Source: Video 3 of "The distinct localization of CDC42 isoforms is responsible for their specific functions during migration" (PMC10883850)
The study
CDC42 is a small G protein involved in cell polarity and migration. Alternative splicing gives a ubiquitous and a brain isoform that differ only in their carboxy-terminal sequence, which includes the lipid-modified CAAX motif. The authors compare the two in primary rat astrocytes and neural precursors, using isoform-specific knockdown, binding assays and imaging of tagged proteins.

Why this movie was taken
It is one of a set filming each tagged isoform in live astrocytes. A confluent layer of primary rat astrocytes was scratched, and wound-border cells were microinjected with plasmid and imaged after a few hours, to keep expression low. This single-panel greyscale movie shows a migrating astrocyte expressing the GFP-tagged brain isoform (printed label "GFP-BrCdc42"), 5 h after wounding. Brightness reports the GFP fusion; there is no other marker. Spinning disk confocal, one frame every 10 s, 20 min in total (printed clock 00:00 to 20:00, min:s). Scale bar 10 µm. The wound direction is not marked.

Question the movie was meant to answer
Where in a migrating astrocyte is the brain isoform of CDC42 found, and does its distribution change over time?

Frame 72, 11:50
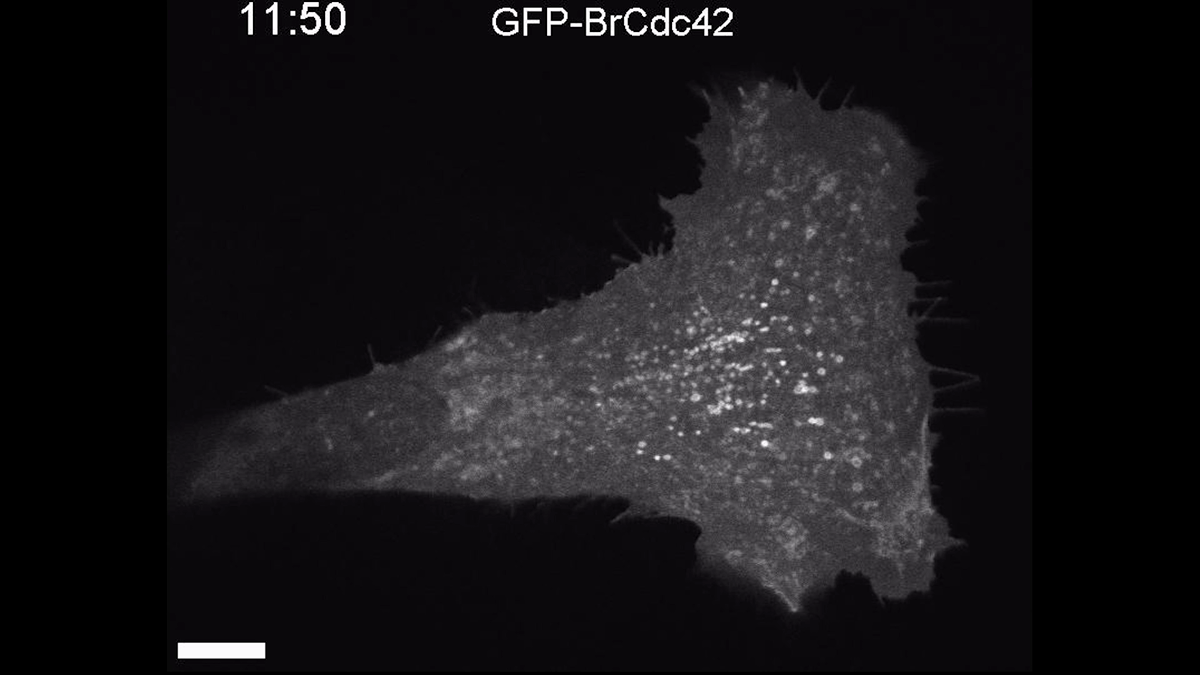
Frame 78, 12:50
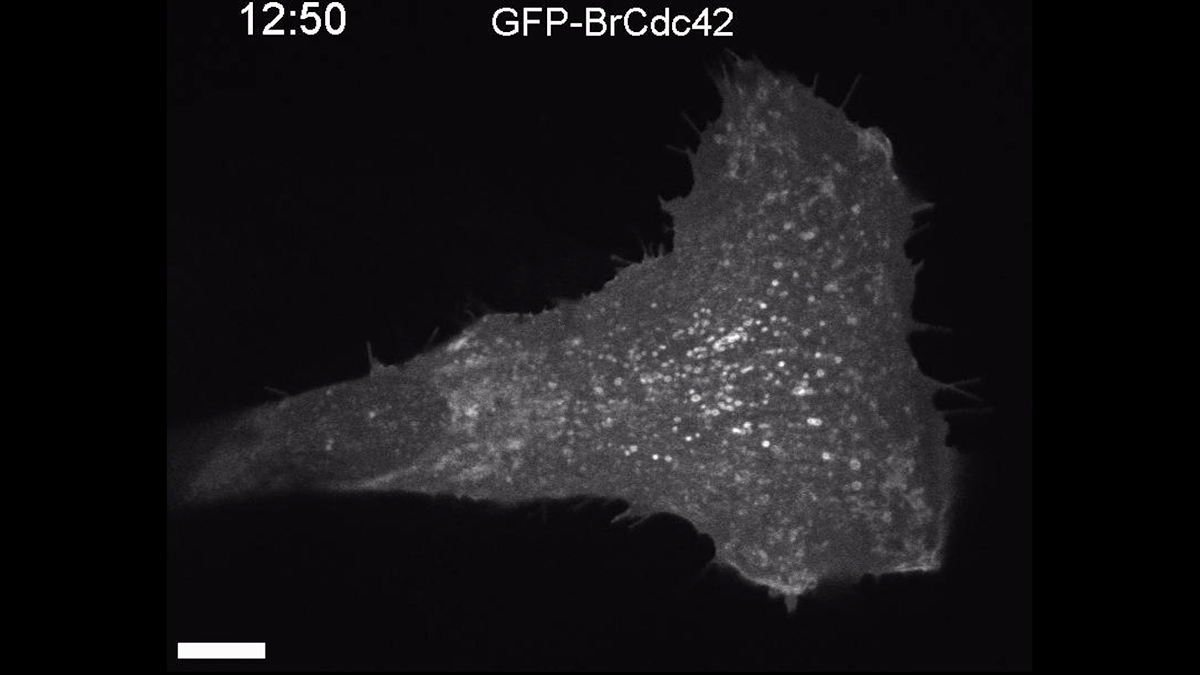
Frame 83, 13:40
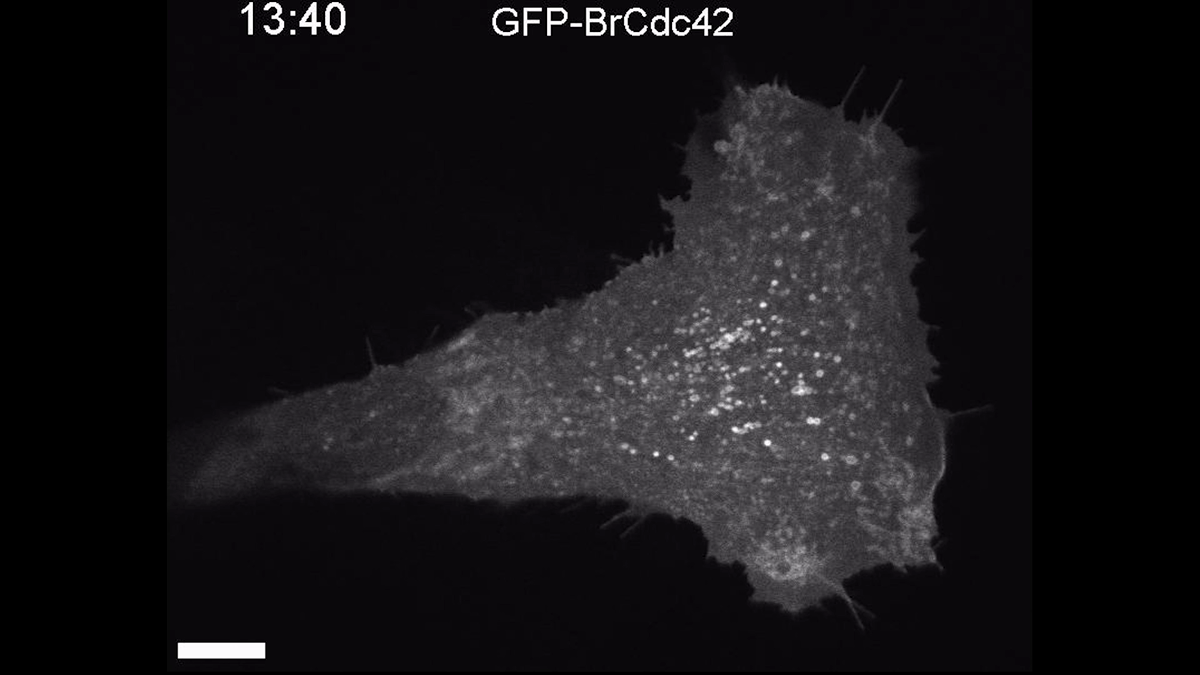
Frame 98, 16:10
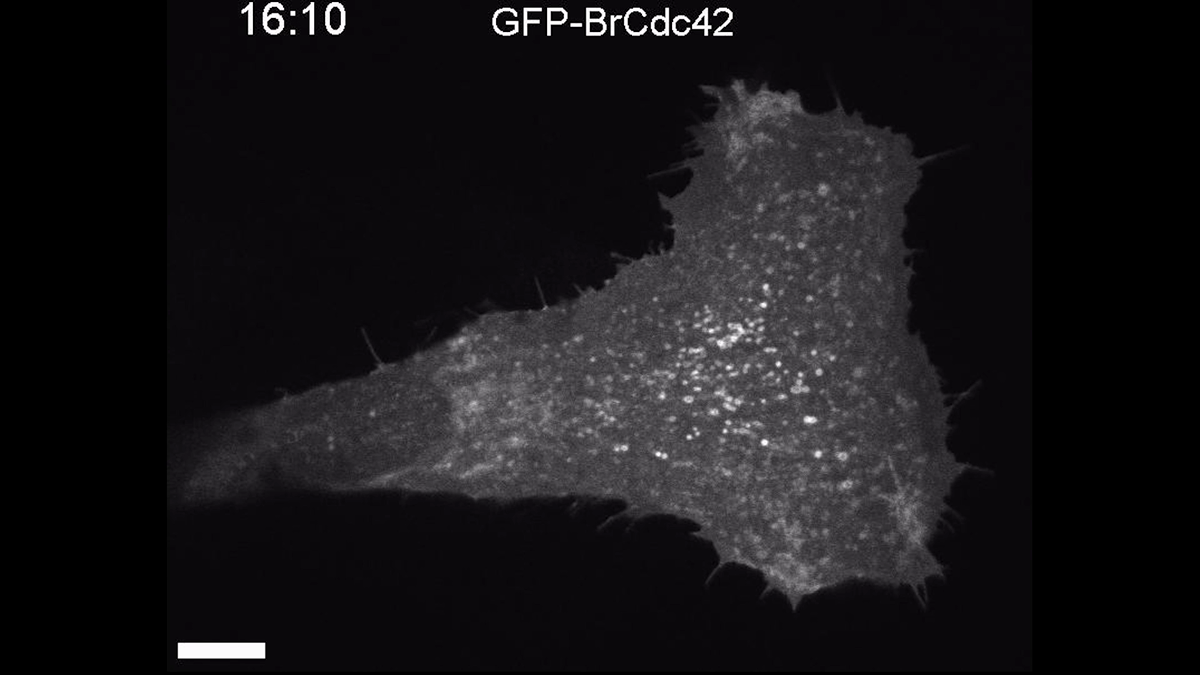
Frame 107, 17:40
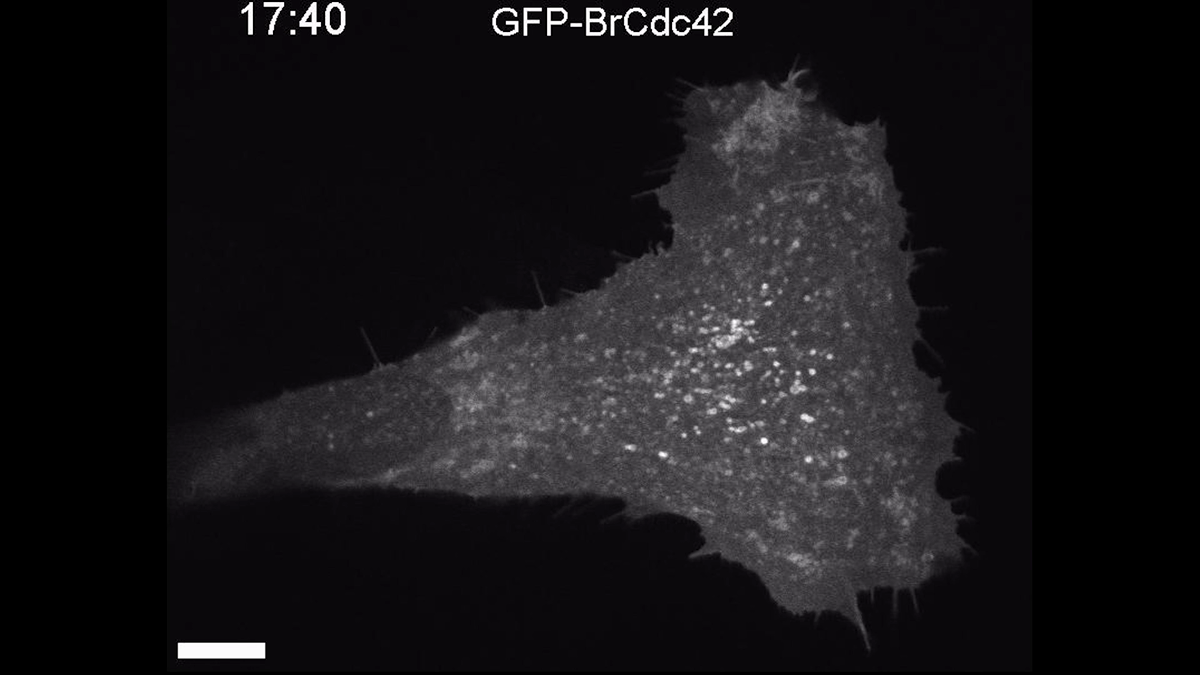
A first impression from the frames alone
Rearward drift is graded: vesicles nearest the front move most while an inner vesicle hardly moves, so the field compacts. Seen, by eye from close-ups: between 11:50 and 20:00 the rings nearest the corner move about 2-2.5 µm rearward. A doublet further in moves about 1-1.5 µm, and a bright compact spot deeper in stays within a few tenths of a micrometre. The notes describe a roughly uniform slow drift, but a gradient means local convergence. Inference: the vesicles may report actomyosin-coupled cytoplasmic flow that starts at the lamella and dies out in the cell body, or a contraction zone. This would also help explain why the fan widens without its front advancing. Whole-cell sliding or stage drift cannot give a gradient, although slow change of shape or focal plane might contribute.

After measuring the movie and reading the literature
Vesicles drift back fastest near the front
In one migrating astrocyte, all 30 tracked vesicles nearest the front crept rearward at about 0.2 micrometres per minute while those deeper in the cell showed no net drift, so this set of vesicles slowly packed together.

Two limits first. The tests that would name the cause (an actin marker, myosin or microtubule drugs) cannot be run on this movie, and one test that could be run came out against a simple flow: 20 long-lived front vesicles did not slow as they moved inward (9 of 20 slowed).

The observation itself is real, in one cell. The first reader judged by eye, from a few vesicles, that those nearest the front drift back most. Tracking between frames 72 and 121 found 30 of 30 front-zone vesicles moving rearward, median 0.22 µm/min; 20 of 22 in the middle zone, at 0.06; and 22 of 49 further in, that is no net drift. The fall-off ends about 24 µm behind the front. The same 47 vesicles became about 12% closer packed front to back and about 4% side to side. Nucleus and upper edge stay fixed to within 0.03 µm/min in x. Correlating the image with bright spots clipped gives the same profile, and a static synthetic movie gives zero. The gradient is present in every quarter of the movie, so it is a standing state.

Slow lamellar retrograde flow is the best explanation, at about 60%. The speed lies in the published lamellum range, where cytoplasmic features move with actin (PMC2535565). During the window the edge advanced about 1.7 µm while vesicles went back, so edge retraction is not the cause; the first reader's picture of a front that does not advance does not hold there. Position predicts speed better than size and brightness. Dynein transport remains possible: published movement is in fast bursts (PMC3167862), which 10 s frames cannot resolve, and about 30% of net front displacement came in larger steps. Vesicle classes with their own speeds would explain the lack of slowing.

I had suggested that the cluster sits at the sink of the flow. The fitted zero-velocity point lies about 9 µm from the cluster centre and its interval excludes it, so that claim is withdrawn. The link to fan widening is untested.

Of three other movies, one repeats the gradient, about tenfold weaker and also in the ubiquitous-isoform channel; two cannot test it.

The source paper reports location, not motion, in the passages and in Figs 3, 4, S1 and S3. Its review file contains only an unquantified remark that large vesicles move less. Inward flow fastest at the periphery is published for keratin (PMC7067805). What is left as new is a measured example in CDC42b vesicles of one astrocyte.

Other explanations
1. Dynein or other minus-end transport: inward, ending in a cluster. Published early-endosome dynein moves are bursts up to about 8 µm/s, with pauses and many short moves (PMC3167862). Here drift is slow and mostly small steps, and texture moves too; but 10 s frames cannot resolve bursts, and about 30% of net front displacement came from steps over 0.25 µm. About 20%.
2. Vesicle classes, each keeping its own speed (mobile peripheral rings, still central bodies): favoured by the absence of slowing; disfavoured by position outperforming size and brightness, and by the clipped-texture result. About 12%.
3. Front retraction or shape change: over the whole movie the edge slope is -0.09 µm/min, but in the claimed window it ADVANCED at 0.16 µm/min, so retraction cannot drive the drift there. My first report said little net retraction; this corrects it. About 5%.
4. Stage drift, focus or linking artefact: fixed references, synthetic static control at 0, same gradient in all quarters. About 3%.

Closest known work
Nearest: PMC2535565 (opened, passages): lamellar retrograde flow 0.05-2.5 µm/min, slowed by Rho-kinase inhibition, phase-contrast features moving at the actin speed. Same: place, speed range, features carried. Differs: other cell types, an abrupt two-zone step, no endosome tracking in the passages read.
PMC7067805 (opened, passages): inward keratin flow in migrating keratinocytes, highest at the periphery and lowest near the nucleus, up to 0.9 µm/min. Same graded map. Differs: keratin, not vesicles.
PMC3167862 (opened, passages): dynein drives most long inward early-endosome movement in bursts; supports the rival.
PMC7759381 (opened, passages): organelles, F-actin and keratin co-move in frog egg extract. Differs: cell-free system, asters.
PMC8590015 (opened, only the abstract passage matched): macropinosomes cross cortical actin toward the cell centre; no flow map seen.
Left as new: a measured graded drift of CDC42b vesicles in one astrocyte.

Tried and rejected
Not supported: stage drift, linking artefact, onset at frame 72, size or brightness as main predictor. Came out against my own reading: no slowing of vesicles as they move inward (9 of 20); cluster not at the fitted sink; no local collective fluctuations (neighbour residual correlation -0.01); tenfold weaker in V1 and present in the other isoform's channel there. Against the first reader: the front did advance in the window, about 1.7 µm. Doublet displacement not verified. V4 tracking first failed, then was repeated.

